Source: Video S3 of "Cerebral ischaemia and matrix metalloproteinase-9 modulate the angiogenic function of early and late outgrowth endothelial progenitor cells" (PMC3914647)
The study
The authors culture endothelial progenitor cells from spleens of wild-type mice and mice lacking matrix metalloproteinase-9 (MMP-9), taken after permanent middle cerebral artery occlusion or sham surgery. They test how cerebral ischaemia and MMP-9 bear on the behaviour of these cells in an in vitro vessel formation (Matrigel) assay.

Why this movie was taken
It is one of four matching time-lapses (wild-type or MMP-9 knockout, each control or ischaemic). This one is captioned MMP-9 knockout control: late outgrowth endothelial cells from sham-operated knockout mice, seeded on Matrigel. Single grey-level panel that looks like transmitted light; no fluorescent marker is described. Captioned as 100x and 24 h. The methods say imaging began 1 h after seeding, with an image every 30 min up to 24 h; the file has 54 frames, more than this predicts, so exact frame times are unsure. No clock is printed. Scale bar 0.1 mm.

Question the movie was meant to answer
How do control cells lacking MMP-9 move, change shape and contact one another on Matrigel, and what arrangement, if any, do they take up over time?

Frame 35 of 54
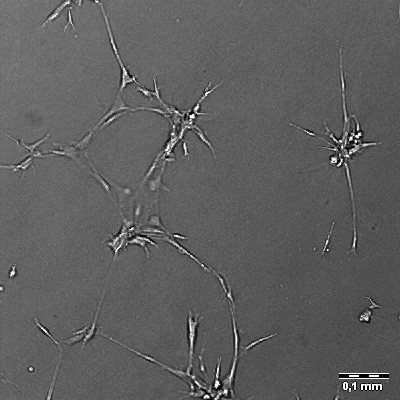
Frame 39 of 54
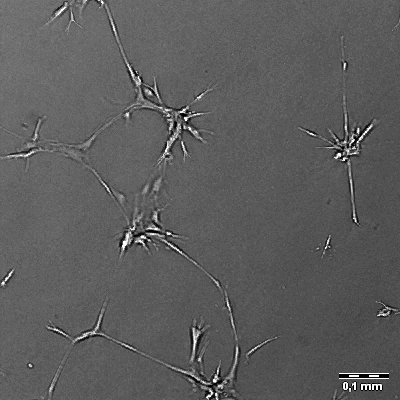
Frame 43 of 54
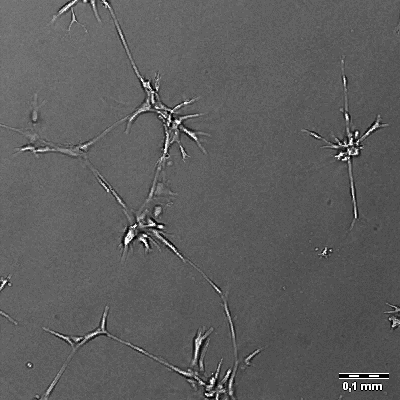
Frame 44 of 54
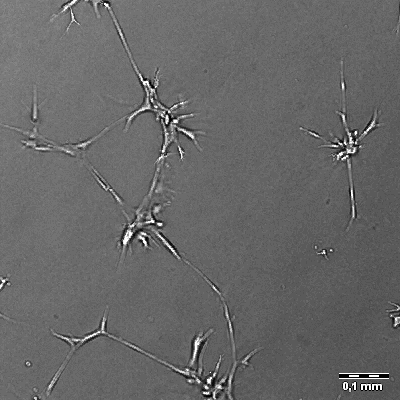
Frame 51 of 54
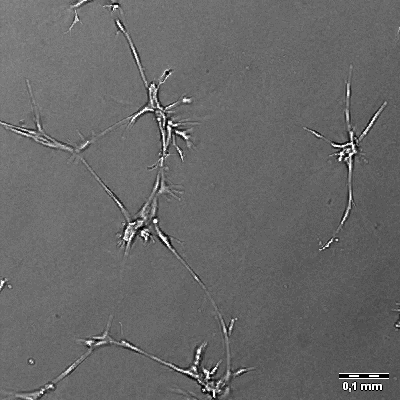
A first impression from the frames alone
Mesh wall is smooth toward the enclosed space and spiky toward open gel. Seen: from about frame 35 the upper cluster, and from about frame 43 the pale cells of the right wall, carry most of their spikes and finger-like processes on the face away from the loop. The inner face is mostly smooth, apart from one curved process around frames 41-51 and a small hooked one later. The hub also keeps spikes on its outer, lower side. The right wall bows outward, although a free strand under tension should be straight or bow inward under inward pull. Inference: the outer spikes may be anchored in the gel and pull the wall outward, so they could be load-bearing guy-lines and not failed sprouts. Alternatives are gel thinned or displaced inside the loop, a secreted inhibitor accumulating there, or inner spikes already used up by zippering. The earlier notes treated the spikes only as unanchored protrusions.

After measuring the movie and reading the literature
Small loops smooth inside, larger loops not
In one small loop of blood-vessel-type cells nearly all spikes stick outward; counting eight loops in three films, the four smallest had no inward spikes and the four largest had some, which suggests loop size rather than enclosure, and nothing shows that the spikes hold the wall out.

What cannot be tested comes first: no film shows the gel, adhesions or a cut, so cause is inference throughout.

The local description is right. On the right wall of the broad loop the outer face is more occupied than the inner in 6 of 6 frames, reaching 32-40% against 0-3% from frame 43, and an automatic trace agrees for the upper part. The wall bows out by about 12-30 um. The pattern belongs to the right wall and hub; the left strands are bare on both faces.

I then counted eight closed loops in three films, one frame each. The result goes partly for the reader and partly against. For: outward processes outnumber inward ones in 8 of 8, although outward counts include pieces of connecting strands. Against: 4 of 8 loops do have inward processes, among them the lower loop of the same film, where the hub's supposed outer fingers and the bottom cluster's prongs point into a closed space. The difference follows size. The four smallest loops have none; the four largest have one to three. I noticed this after counting, the loops are not independent, and at a looser threshold one small loop gains an inner process. The knockout ischaemic film had no loop in 19 frames viewed.

A plain history fits. In the one loop followed, a forked inner spike and a long inner arm were present at frames 20-29 and were folded into the wall by 30-35. The pale cells stayed outside the taut strand and grew fans there. In a small loop a neighbour is soon met; in a larger one inward processes can last. Whether this happened in the other seven was not followed, and an inhibitor building up in small loops would fit the counts too. The endothelial model in PMC2528254 already has large lacunae subdividing by sprouting and small ones closing.

The guy-line idea is weak but not excluded. The spikiest row moved inward about 12 px with its spikes, so they are not fixed anchors. Two spikes parted at frames 53-54; one left its tip and a stub, yet the wall did not spring inward. With one frame after it and jitter of up to 4 px, this is a poor test. The mid-wall did lag and the bow was largest late, which favours some holding.

The paper counts rings, tube length and branch points; figures 3-5 and the supplement text show nothing on wall faces. The Figure S4 image could not be opened. Overall: a real local pattern, perhaps shared by small loops, not an MMP-9 effect that can be shown here.

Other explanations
1. Enclosure itself makes the inside smooth (about 15% as a strict rule). For: outer greater than inner in 8 of 8 loops (inflated), inner zero in 4 of 8. Against: inner processes in 4 of 8, including the lower loop of the same movie, where inner activity was 0.11-0.16 on the hub face and 0.21-0.22 at the bottom cluster, f33-35.
2. Inhibitor or thinned gel inside (about 10%). A build-up stronger in small loops would also fit the size trend, so it is not excluded; no measurement possible here.
3. Load-bearing guy-lines (about 10%). For: the bow is largest late (14-15 px at f52-54); mid-wall x shifted only 167 to 162; a broken spike left its tip behind. Against: the spikiest row moved inward, x 170 to 158, f38-53, and the outer activity moved with it. On 1 of 1 usable break interval (f53-54, two spikes) the wall did not spring inward (158 to 161, 161 to 162), but row-to-row jitter is up to about 4 px and one frame follows, so this test is weak. Lower wall shifted outward before fans were dense, on traces that are unstable at f38-42.
4. Trailing retraction of an inward-moving wall (contributor, about 30%). Against: pale fans grow outward at f43-50.
5. Convex or wide-angle side favours spikes (contributor, about 30%); judged by eye, curvature not measured. The nearly straight WT ischaemic wall spiky on one face counts against.
Contributors overlap.

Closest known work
PMC2528254 (opened, passages), nearest: endothelial network model with cell-free lacunae; only cell-gel interfaces extend, pseudopods extend outward where the signal is shallow; smaller lacunae shrink and vanish while larger ones subdivide by sprouting. Same: growth into a lacuna depends on its size. Different: simulation, no count of processes by face. Left as new: counts in 8 real loops and absorption of inner processes in one.
PMC12527913 (opened, passages): crawling protrusions at convex, purse-string at concave epithelial gap edges. Different tissue.
PMC4510701 (not opened, abstract): gap geometry and closure mode.
PMC12492523 (not opened, abstract): graph measures of tube-assay networks.
PMC3914647: source, opened.

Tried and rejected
- Phase-correlation drift followed the cells; one debris particle used, automatic debris search gave two weak points.
- Band measure on WT walls crowded by neighbouring strands; several outer values exceed inner there, for example WT control top wall.
- First loop count used wrong background boxes and found almost nothing, even visible spikes; discarded and redone.
- My earlier statement that WT loops simply contradict the pattern was too strong: in 8 of 8 loops outer exceeds inner.
- MMP-9 link: not testable, one field per condition and no loop in KO ischaemic.

